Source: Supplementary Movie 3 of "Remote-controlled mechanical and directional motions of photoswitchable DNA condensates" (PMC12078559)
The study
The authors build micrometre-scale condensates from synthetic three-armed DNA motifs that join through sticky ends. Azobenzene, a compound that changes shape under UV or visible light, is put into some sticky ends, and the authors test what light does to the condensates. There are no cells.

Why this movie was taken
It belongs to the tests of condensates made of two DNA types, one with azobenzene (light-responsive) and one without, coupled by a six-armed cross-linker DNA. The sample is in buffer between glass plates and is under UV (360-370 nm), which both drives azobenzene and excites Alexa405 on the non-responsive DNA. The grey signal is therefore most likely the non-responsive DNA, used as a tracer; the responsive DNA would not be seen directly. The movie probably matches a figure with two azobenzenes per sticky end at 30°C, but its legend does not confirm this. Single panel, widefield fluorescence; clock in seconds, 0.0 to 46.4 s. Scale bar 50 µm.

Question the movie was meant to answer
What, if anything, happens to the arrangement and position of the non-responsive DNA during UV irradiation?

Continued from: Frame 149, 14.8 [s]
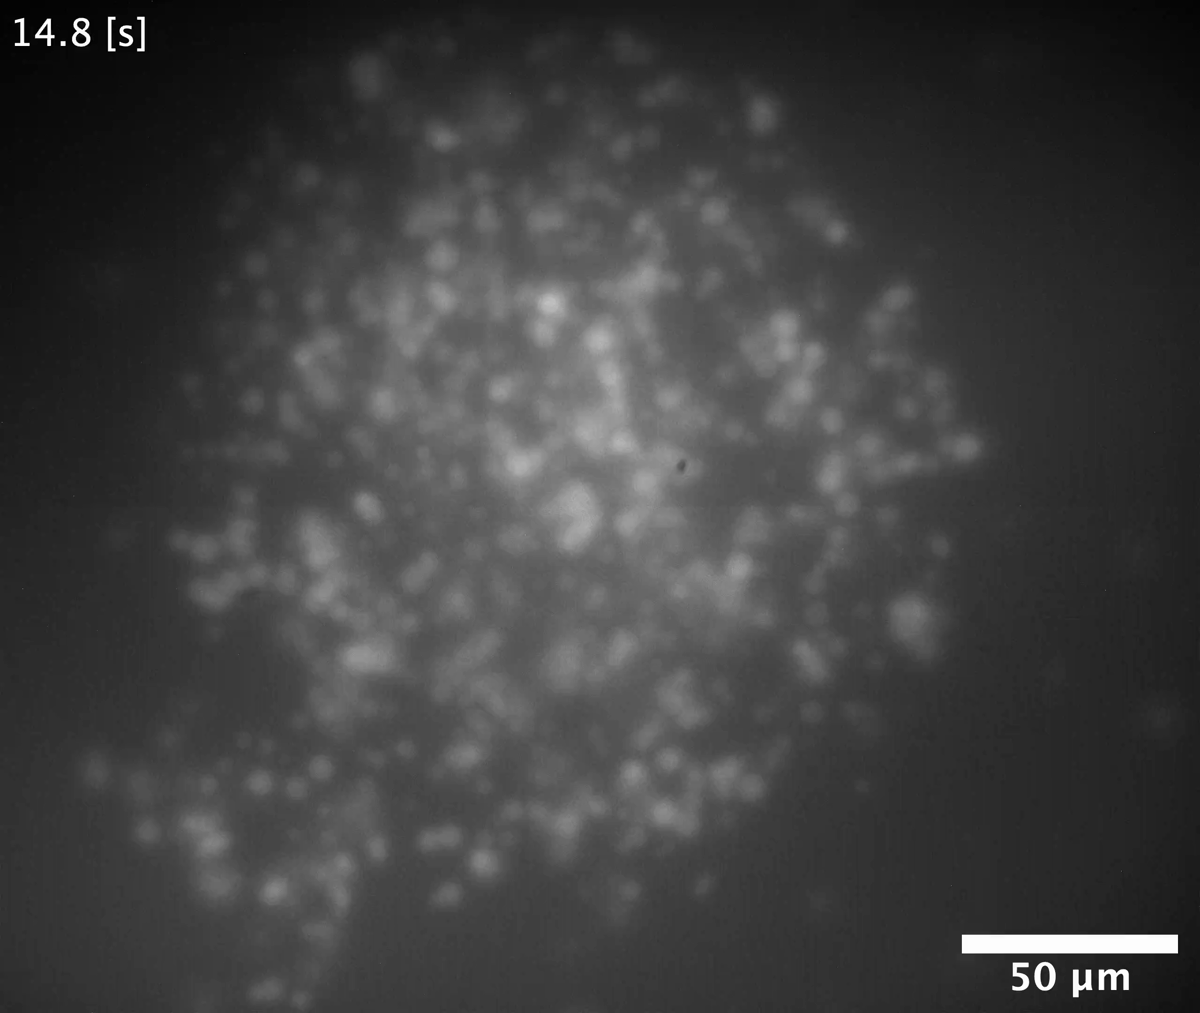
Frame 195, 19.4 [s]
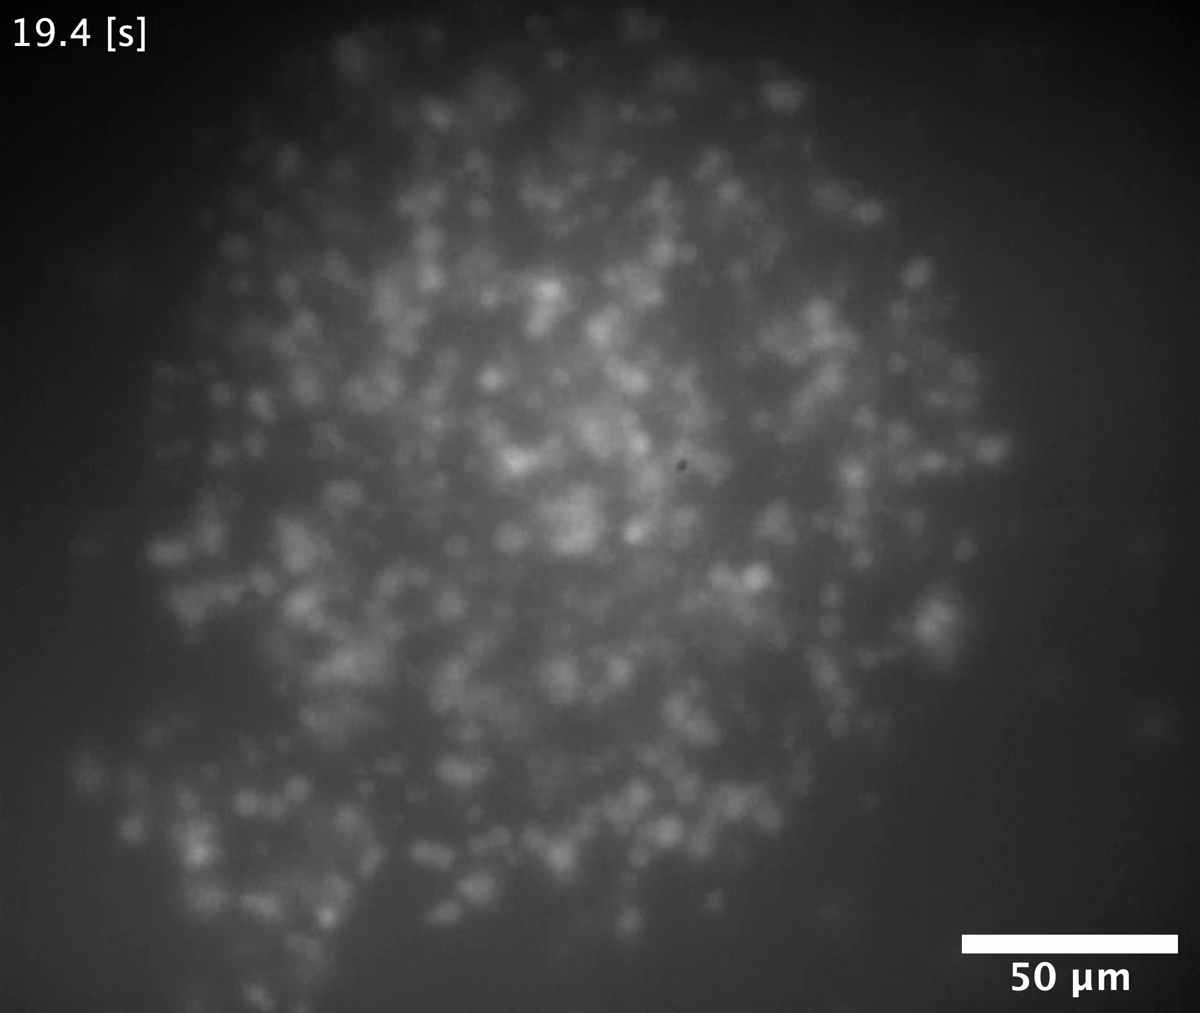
The coupled network is still spreading, and at least one apparent link within it gives way. The chain near the core stays drawn out for over a second, then kinks and separates into shorter pieces between about 16 and 17 s. This qualifies my earlier reading: any links along it were weak or temporary, or the chain was partly chance overlap in depth. If they were real, cross-linked responsive DNA probably yielded under the stretching. The branched string on the flank also parts into two strands. Most individual clumps persist, but a large core clump looks broader and fainter, through loosening or defocus.

Edge clumps move out about 6-8 µm in 4.6 s (roughly 1.4 µm/s), widening the body to nearly 200 µm. Core clumps move only 1-2 µm, while a mid-flank group travels about 8 µm, as far as the edge beyond it, so the inner region is still stretching most. The side piece is pushed a further 5-7 µm nearest the body and 1-2 µm at its tips.

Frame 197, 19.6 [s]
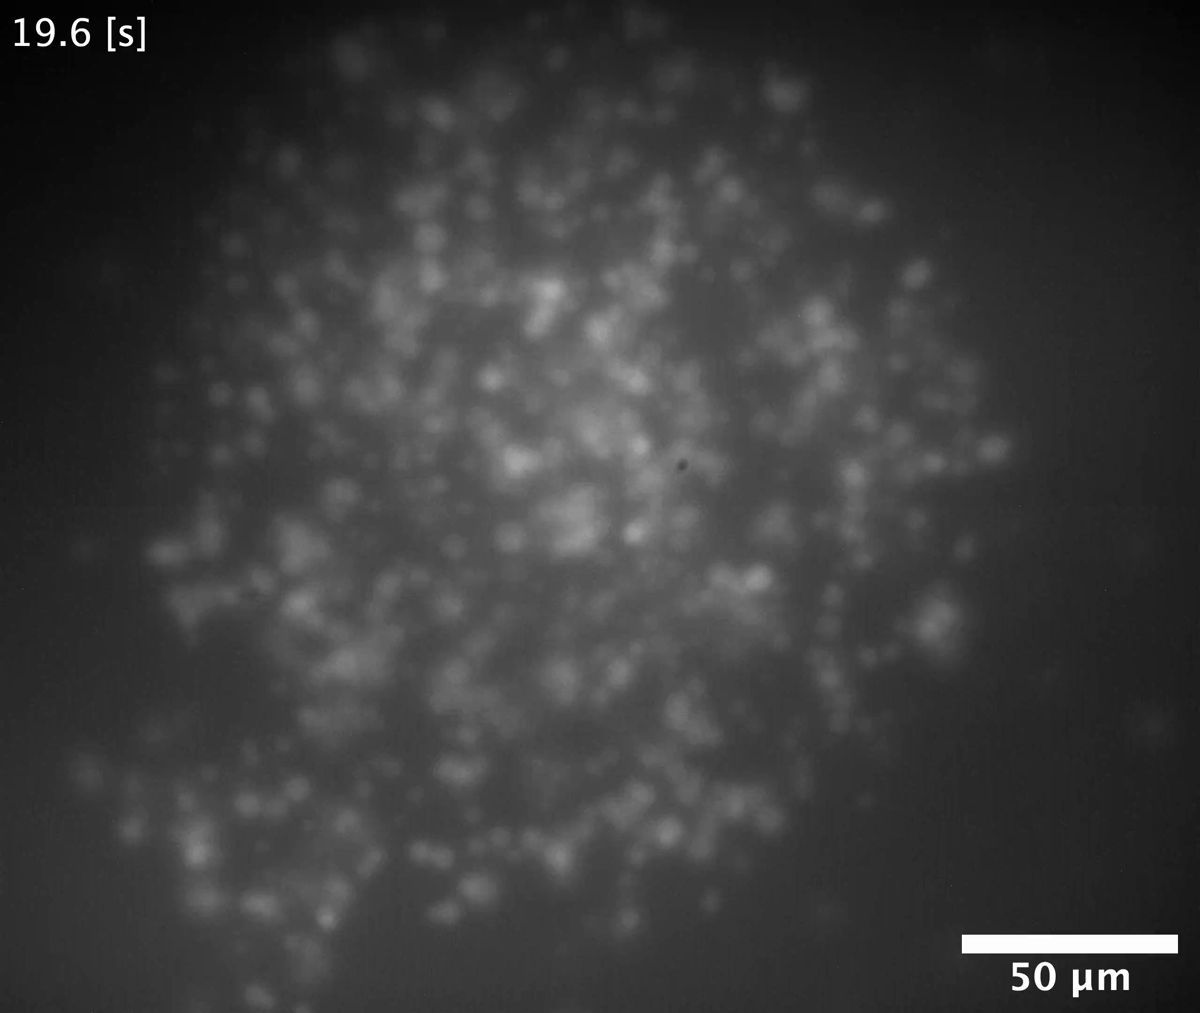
The coupled network shows no clear rearrangement over this 0.2 s. The non-responsive clumps keep their neighbours, and edge clumps shift by no more than about 0.5 µm. At the recent spreading rate of roughly 1.4 µm/s they should move only about 0.3 µm, and random thermal motion of clumps this size would be similar, so this interval cannot show whether spreading has slowed further. It does rule out another burst like the first one, when flank clumps moved 2-6 µm in the same time. Whatever drove that early release, the later movement is gradual, as expected if the UV-loosened responsive DNA is now yielding viscously.

The broad core clump stays in place without breaking up, so its bonds hold at least this long. The slight dimming is shared by clumps and the haze between them, so lamp fluctuation or bleaching is likelier than sudden loss of DNA.

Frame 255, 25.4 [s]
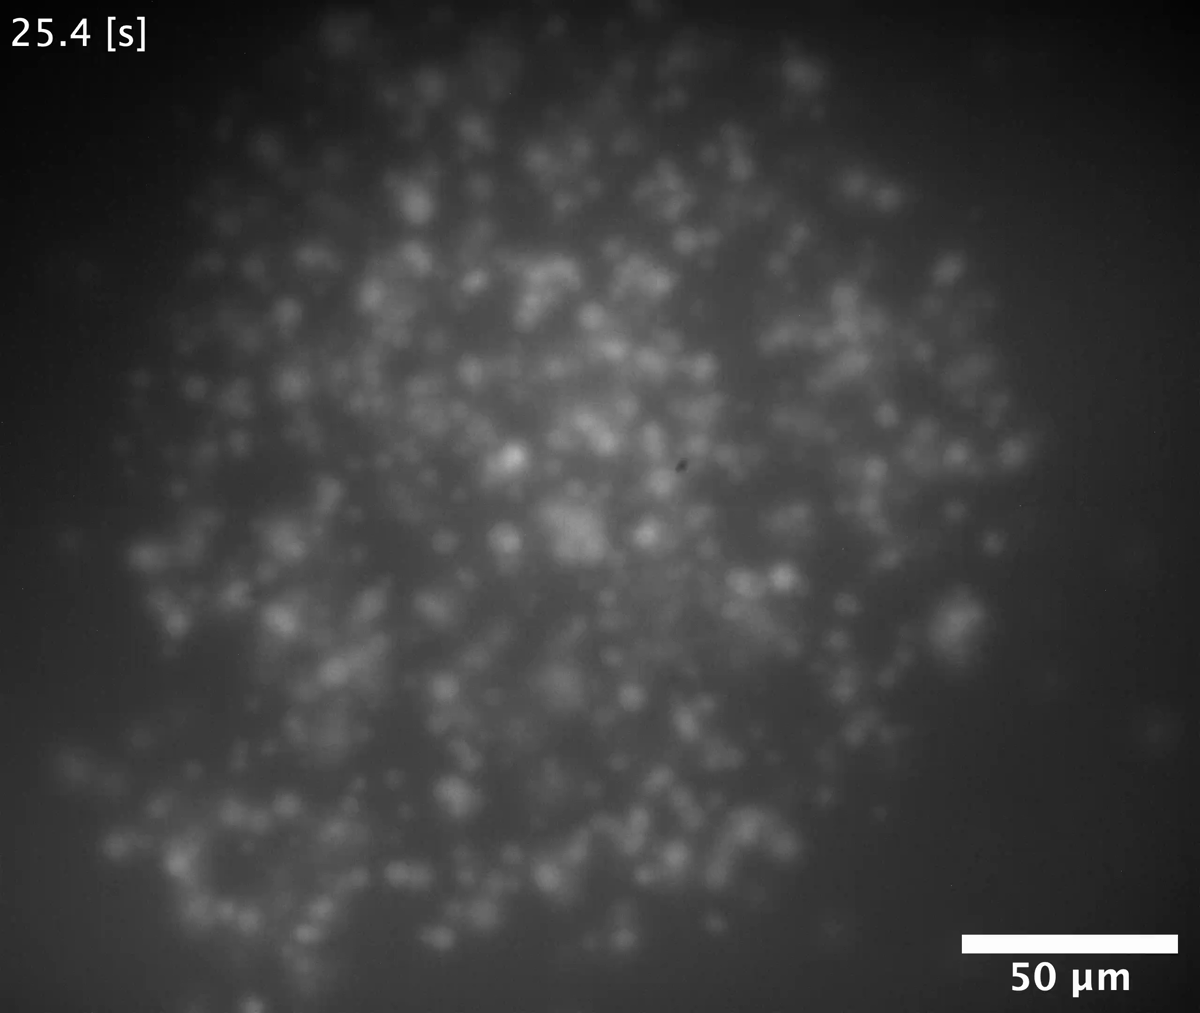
The coupled network is still spreading and slowing, with its centre, as before, yielding proportionally more than its rim. Edge clumps move out about 4-7 µm in 5.8 s (roughly 1 µm/s, down from 1.4), widening the body to about 205 µm, only about 5%. Clumps near the core meanwhile separate by about 10% on average; the pair either side of the broad core clump goes from about 29 to 33 µm, roughly 15%. A bright mid-flank pair travels 5-6 µm, as far as the edge. So the outer zone still moves nearly as a unit while the interior stretches, probably because the thicker centre is still feeding loosened responsive DNA outward.

The broad core clump neither splits nor fades further, which makes progressive dissolution less likely and defocus or a stable loose cluster more so.

The side piece opens into a ring around a dim gap. Several of its outer clumps now move 3-5 µm, about as far as those nearest the body, so the fading-push gradient has weakened; its own network may be spreading too.

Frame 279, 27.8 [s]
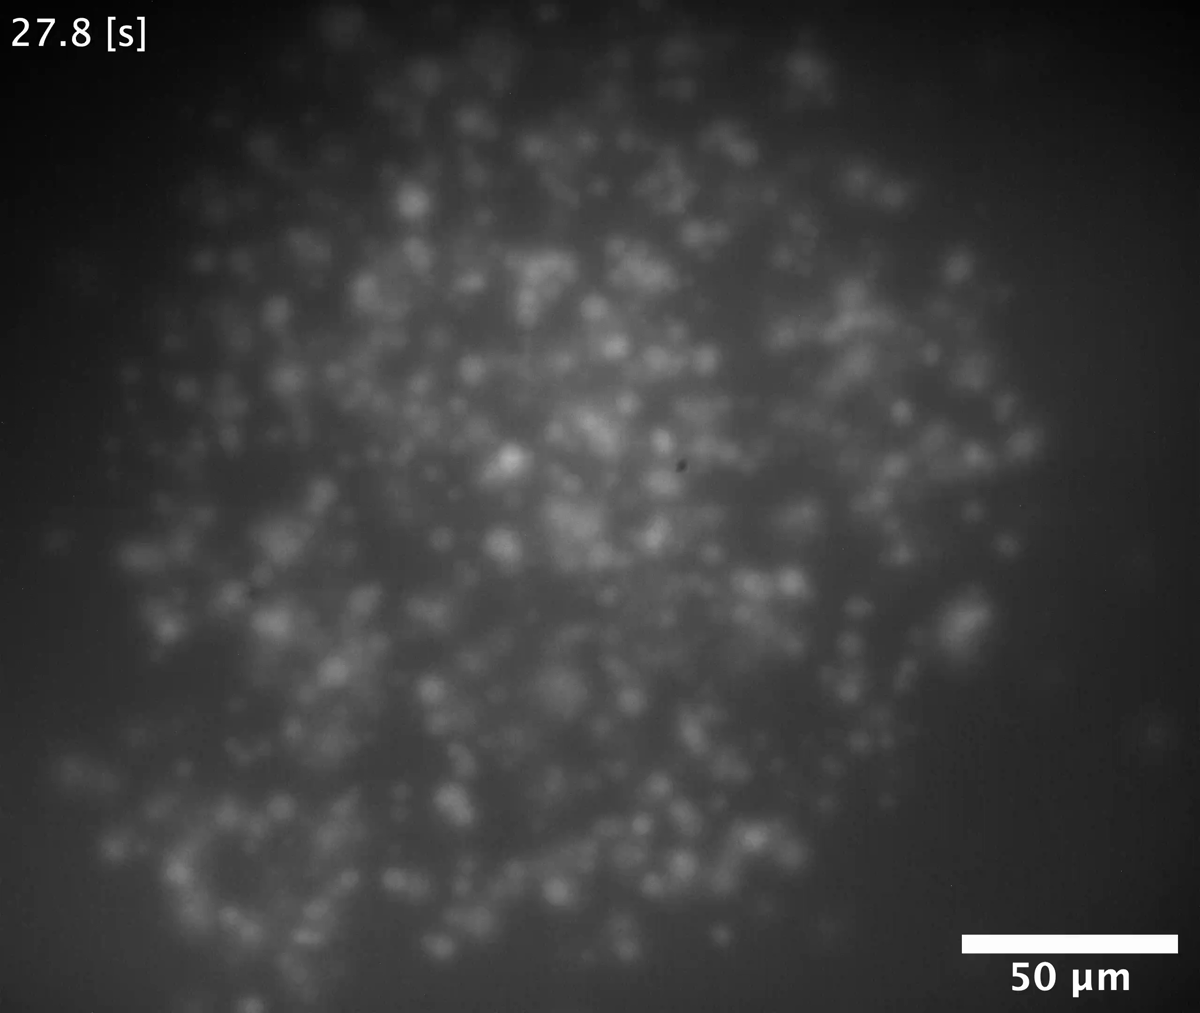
The coupled network is still yielding outward, and its interior continues to stretch faster than its rim. In 2.4 s most clumps on the lateral and lower edges advance about 2-3 µm (close to 1 µm/s, so no clear further slowing), widening the body by only about 2%, to nearly 210 µm. The clumps flanking the broad core clump separate from about 33 to 35-36 µm, roughly 8%. This fits softened responsive DNA still flowing out of the thicker centre. A bright mid-flank pair travels about 2 µm without parting, so some non-responsive clumps remain associated even as their surroundings deform.

The broad core clump now becomes fainter and less compact, with a lobe extending from its lower side. I read its stability too firmly before: it is probably a loose cluster being opened by the same stretching, although movement through focus remains possible. Small clumps elsewhere persist, so general dissolution of non-responsive DNA is not evident. The side piece keeps its ring and shifts only about 0.5-2 µm.

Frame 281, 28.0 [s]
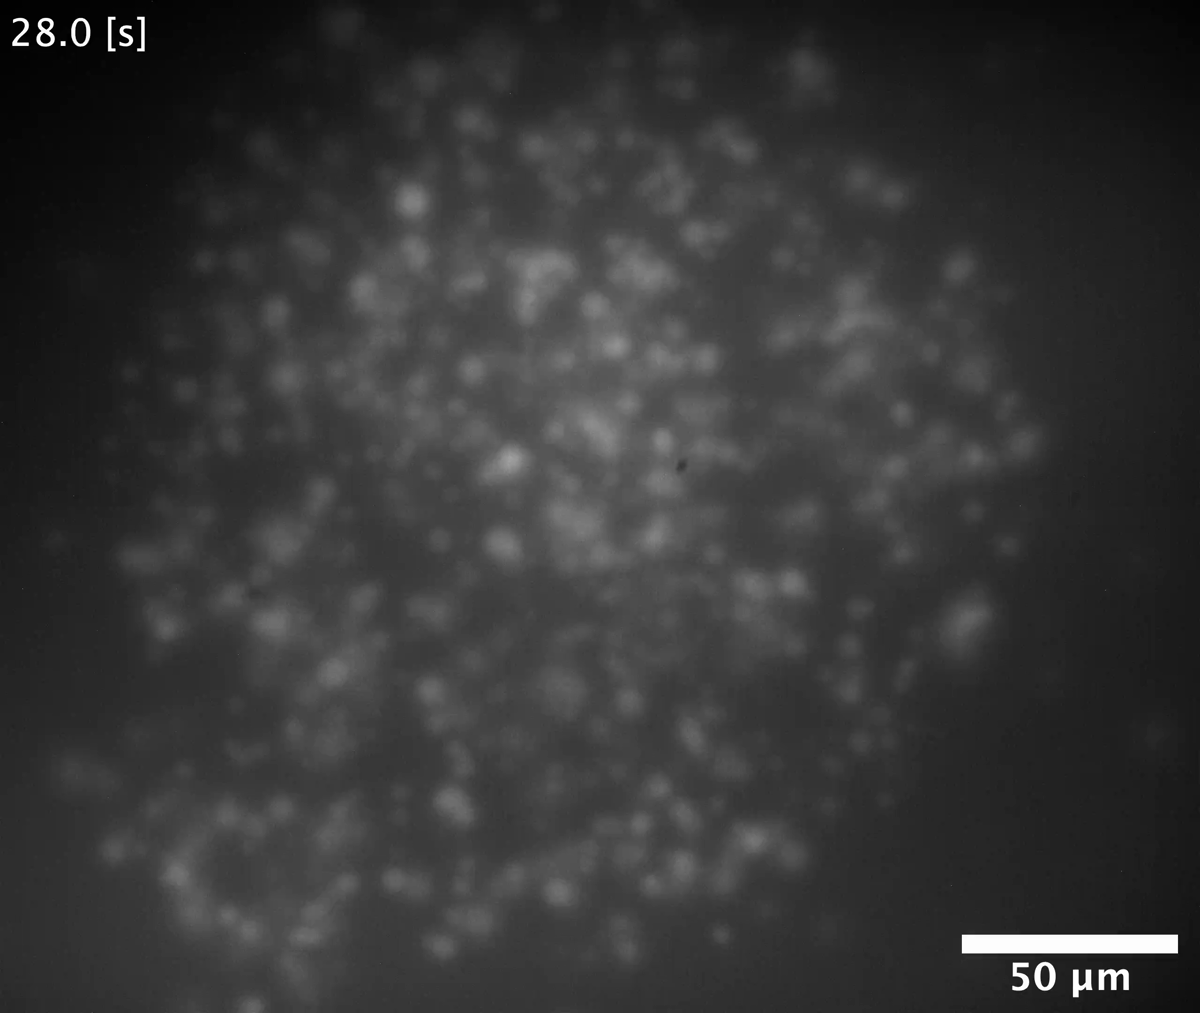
The coupled network shows no resolvable rearrangement over this 0.2 s. The non-responsive clumps keep their neighbours and mostly shift by less than about 0.5 µm, which is consistent with both the recent spreading rate of roughly 1 µm/s (about 0.2 µm expected) and random jiggling. No abrupt release or recoil occurs, as expected if the UV-loosened responsive DNA is yielding slowly and viscously, but the interval is too short to show whether spreading is slowing.

The broad core clump keeps its lower lobe, so that shape is not single-frame noise; its bonds are not visibly failing within this time, although defocus still hides its structure. Clumps and the haze between them dim slightly together, again pointing to lamp fluctuation or bleaching rather than DNA loss. Because such a shared change can occur within 0.2 s, the core clump's fading in the last note is weaker evidence of opening than its altered outline.

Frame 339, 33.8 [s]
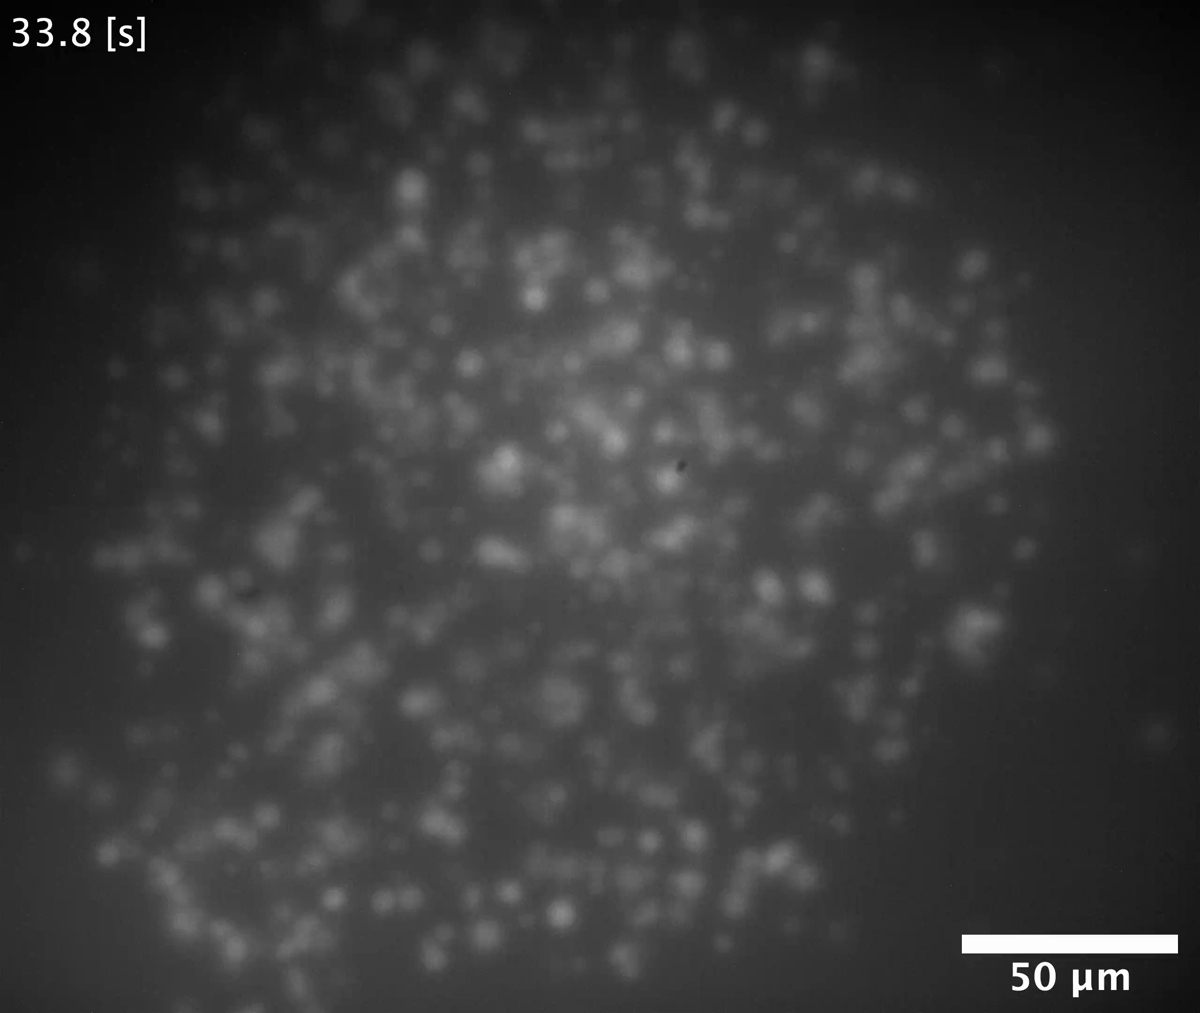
The coupled network is still creeping outward, now more slowly. Edge clumps mostly advance 2-5 µm in 5.8 s (roughly 0.7 µm/s, down from about 1), widening the body by about 3% to nearly 220 µm. The interior again stretches more: clumps flanking the broad core clump separate from about 35 to 41 µm. Even the bright mid-flank pair, previously travelling together, moves apart from about 9 to 11 µm. This fits softened responsive DNA still yielding between non-responsive clumps, whether or not a few weak links remain.

The broad core clump now resolves into several smaller spots. All clumps blurred around 30 s and then sharpened together, so focus has changed, and the spots may have been there all along. This makes a loose cluster likelier than one dissolving clump, and its earlier fading was probably largely defocus. Compact clumps persist throughout, so their own bonds evidently hold under UV. The side piece keeps its gap, while its outer clumps shift up to about 5 µm away from the main body.

